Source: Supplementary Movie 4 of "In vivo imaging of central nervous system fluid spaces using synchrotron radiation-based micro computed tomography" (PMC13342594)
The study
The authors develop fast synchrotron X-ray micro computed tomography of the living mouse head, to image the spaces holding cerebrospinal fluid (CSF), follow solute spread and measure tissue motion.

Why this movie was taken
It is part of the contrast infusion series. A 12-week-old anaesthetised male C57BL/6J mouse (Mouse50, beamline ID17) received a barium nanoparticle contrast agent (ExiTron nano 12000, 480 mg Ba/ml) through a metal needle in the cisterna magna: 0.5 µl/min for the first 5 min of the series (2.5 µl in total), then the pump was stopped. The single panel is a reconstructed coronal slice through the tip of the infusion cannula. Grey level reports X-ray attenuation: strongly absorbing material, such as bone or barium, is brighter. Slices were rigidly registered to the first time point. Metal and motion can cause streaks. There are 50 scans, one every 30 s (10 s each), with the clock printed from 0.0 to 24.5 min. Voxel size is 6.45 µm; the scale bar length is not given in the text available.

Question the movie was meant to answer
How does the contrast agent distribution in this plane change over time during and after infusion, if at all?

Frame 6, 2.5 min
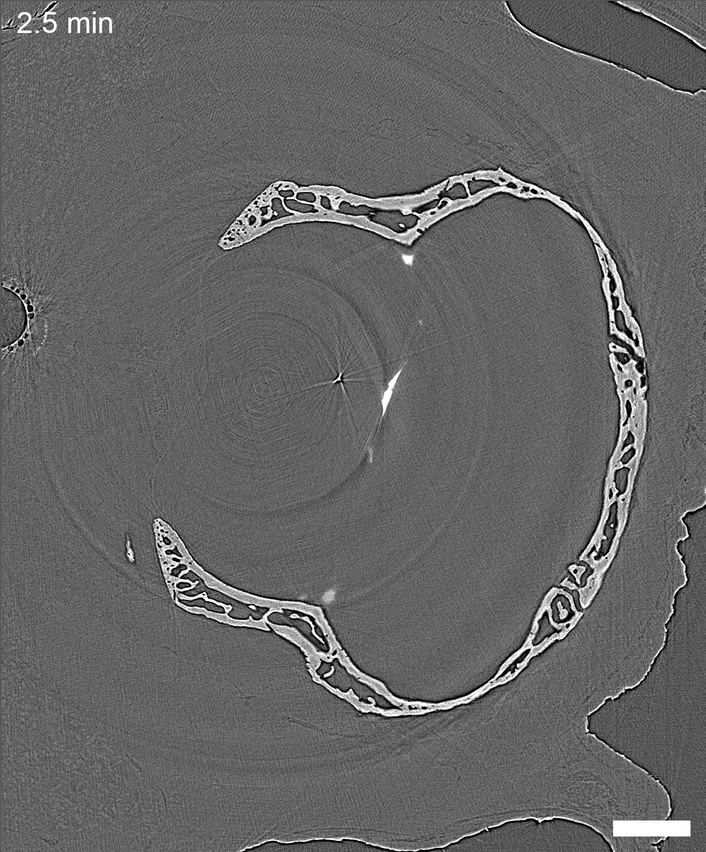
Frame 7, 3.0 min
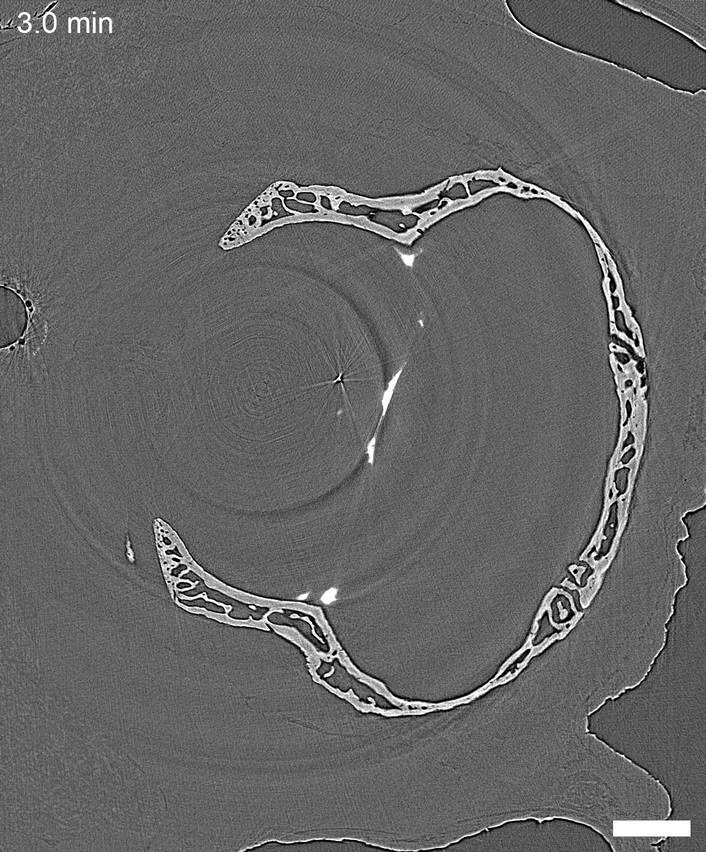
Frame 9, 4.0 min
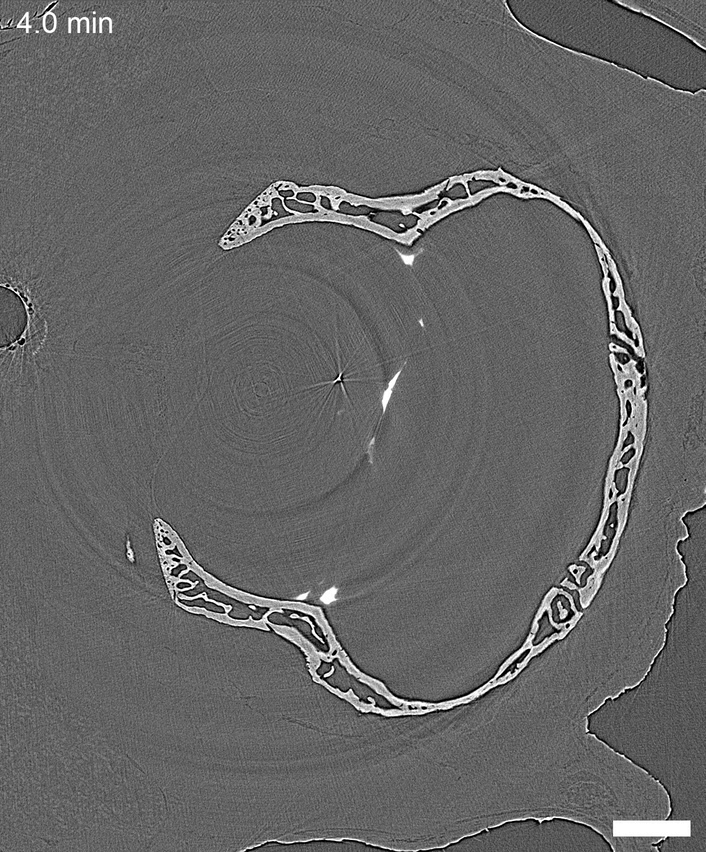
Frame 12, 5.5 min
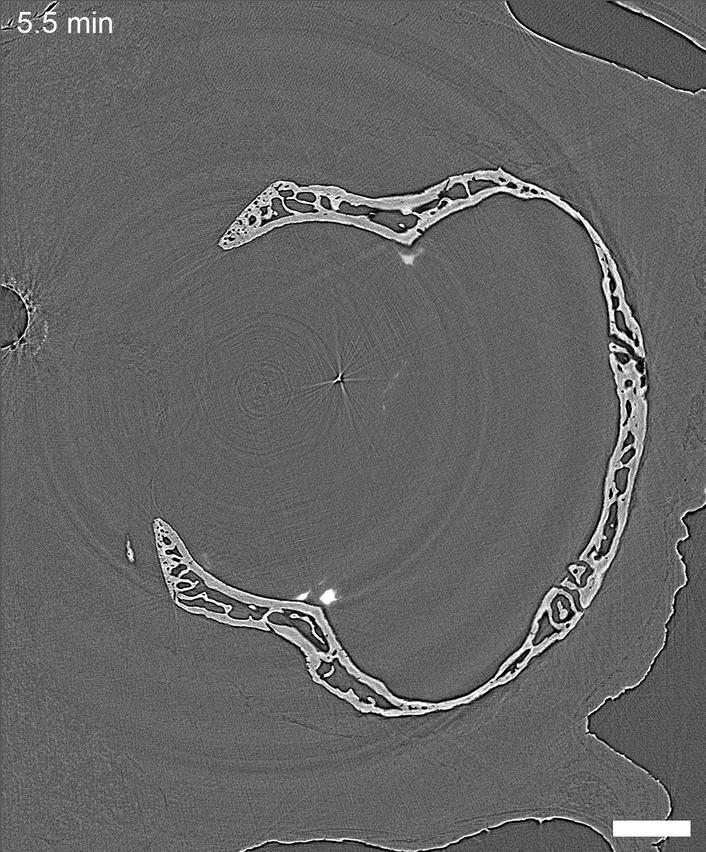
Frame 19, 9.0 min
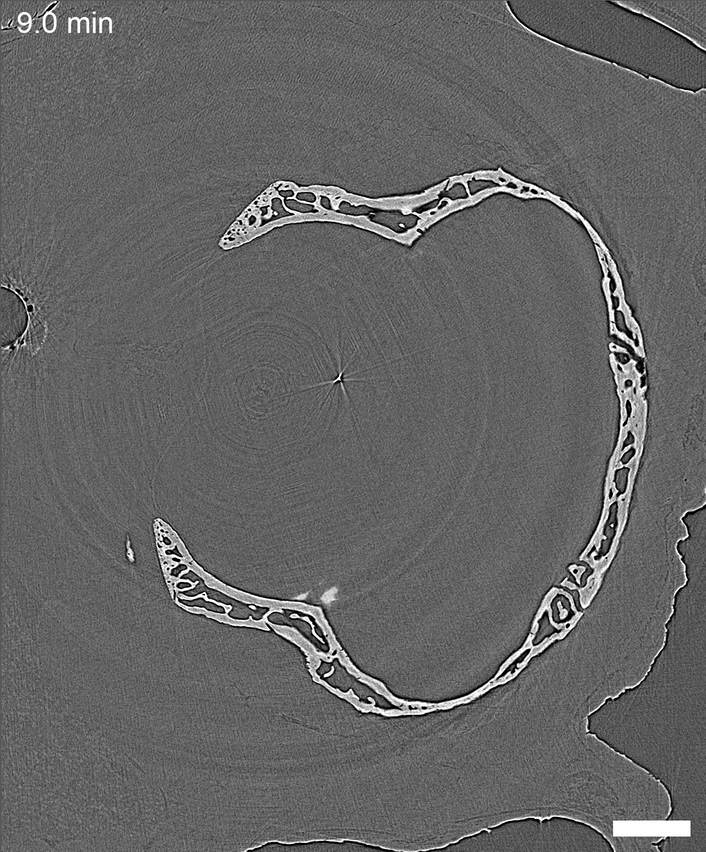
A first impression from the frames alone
The cleft empties of barium before the programmed end of infusion, one compartment at a time. The second cleft pocket is dense at 3.5 min, pale at 4.0 min and gone by 4.5 min, while the main pocket beside it stays dense and is almost gone at 5.5 min. Nanoparticle diffusion is too slow to clear a pocket in 30 s, and the pump was programmed to run until 5 min. Clear CSF therefore probably displaced the agent, or the fluid space changed shape. Possible causes are redirection of the infusion jet, faltering delivery, narrowing of the cleft, or the dense suspension moving out of plane as a whole. Infusion can itself change CSF paths, so this bears on how cisterna magna tracer studies are read.

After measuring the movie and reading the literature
Injected contrast washes rapidly out of one slice
In one mouse, barium infused into the fluid space behind the brain began to leave all four central pockets of the imaged slice while the pump was still set to run, but only two were empty before its planned stop, and the movie cannot say why; the paper already plots the fall in the main pocket.

No cause was tested here: the movie is one slice of one mouse, and barium mass in 3D, neighbouring slices and pump records are unavailable.

The first reader saw the central fluid cleft lose its barium before the pump's planned stop at 5 min. The second pocket behaves as described: grey excess 121 at 3.5 min, 37.6 at 4.0, 2.4 at 4.5, with the skull fixed within 0.15 pixel. All four central pockets were below half of peak before 5 min, but only two of four had reached 10%; the dot did so at 5.04 and the main pocket at 5.45 min. The main pocket did not simply stay dense: its area shrank from 3.0 min, partly hidden by saturation. The title should therefore read 'starts to empty'.

Among the four central pockets the first filled was the last to empty. That is not a general rule: three of three lateral pockets filled at about the same time as the small ones and kept half their signal until 5.8-11.2 min.

Diffusion of 110 nm particles is too slow (inference), so fluid moved. In the scan where each region paled, four of five kept most of the old outline above noise, favouring replacement by clear fluid; the fifth kept 36%, and outlines shrink at stricter thresholds, so some narrowing is possible.

Why is open. The apparatus drawing shows an upright mouse, and so concentrated an agent should sink; theory says far smaller density differences matter. But barium also reached a higher plane, and one projection shows no clear spinal plume. Delivery may have faltered: the authors report backward flow of agent in another mouse. Yet in that mouse contrast went on rising after the planned stop, the opposite error. Either way, the programme is a weak clock, and the text and Supplementary Table 2 disagree on this mouse's dose. Figure panels also seem labelled half a minute later than the movie.

The main fall is published: peak at 3 min, near zero 2.5 min later, in text and Fig. 4c. What remains is the timing of the unplotted pockets in one animal. No other movie has a cisterna magna infusion; in Movie 2, four of four ventricular regions declined slowly. I rate it a partly confirmed, mostly published observation of low interest. The deciding test is barium mass and neighbouring slices in the authors' deposited data, with the pump log.

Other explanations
1. Net delivery faltered or reversed (about 35%). For: the main pocket, first filled, is the last of four central pockets to empty; agent was pushed back into the syringe in Mouse63 (1 animal); the line contained 2 ul air; the pump schedule is a poor clock, since Mouse63 contrast rose to 9-9.5 min with a programmed 5 min stop. Against: that error is in the opposite direction (delivery outlasting the programme); the lateral pockets do not follow the order; rostral curves peak late; the main pocket itself reached 10% only at 5.45 min, after the programmed stop, so it needs no delivery failure. 
2. Sinking or redirection (about 35%). For: the set-up drawing shows an upright, head-up mouse; 480 mg Ba/ml should be far denser than CSF (inference, density not measured). In Movie 3 the contrast centroid moves down the image, row 96 to 168 while filling and 168 to 182 from 9 to 25 min, but normal flow and anatomy could do this. Against: agent also reached a plane 1.6 mm rostral; the single 4 min projection shows no clear spinal plume. 
3. Cleft narrowed (about 15%). For: dense area shrinks gradually; far pocket lost its outline. Against: both main halves and the dot kept theirs. The empty cleft cannot be seen. 
4. Brain tissue or slice moved (under 5%): skull fixed, tissue within it not checked. 
5. Diffusion (under 1%). 6. Display artefact (under 2%).

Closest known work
Nearest: PMC13342594, the source (opened, passages): same animal, same fall of the main pocket. Left as new: only the second and small pockets' timing and order, in 1 mouse. 
PMC11108058 (opened, passages): theory that density differences of only 0.0001-0.01 steer intrathecal drug up or down in upright subjects; same candidate mechanism, but human spinal canal and no cisterna magna. 
PMC6186187 (opened, passages): rat cisterna magna MRI at three infusion rates, tracer accumulating near the cisterna at the high rate; small tracer, hours-long imaging. 
PMC7979157 (opened, passages): mouse cisterna magna, single versus dual syringe; asks whether injection drives pial perivascular flow, not cisternal washout. 
PMC12224956 (opened, passages): mouse ventricular contrast, 0.5 ul/min, MRI; not cisternal. 
PMC10994990 and PMC6715675 (search abstracts only, not opened): syringe-pump start-up delay; 100 nm particles given intrathecally to mice.

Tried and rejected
A last-filled-first-emptied rule for the whole plane: rejected, 3 of 3 lateral pockets contradict it. Unqualified 'outline kept while paling': narrowed, fails in 1 of 5 regions and at stricter thresholds. 'Cleft empty before the pump stop': narrowed to 2 of 4 pockets. In-plane drift and repeated frames: rejected. Summed plane signal (148k, 144k, 121k, 106k, 86k, 62k at 3.0-5.5 min): saturated, so not barium mass. Local-drop measure on Movie 6: dominated by choroid plexus motion. Reading delivery from the metal cannula, or a spinal plume from the 4 min projection: inconclusive. Searches for cisterna magna contrast sinking in an upright rodent: no match among titles and abstracts of open papers, which does not show that none exists.

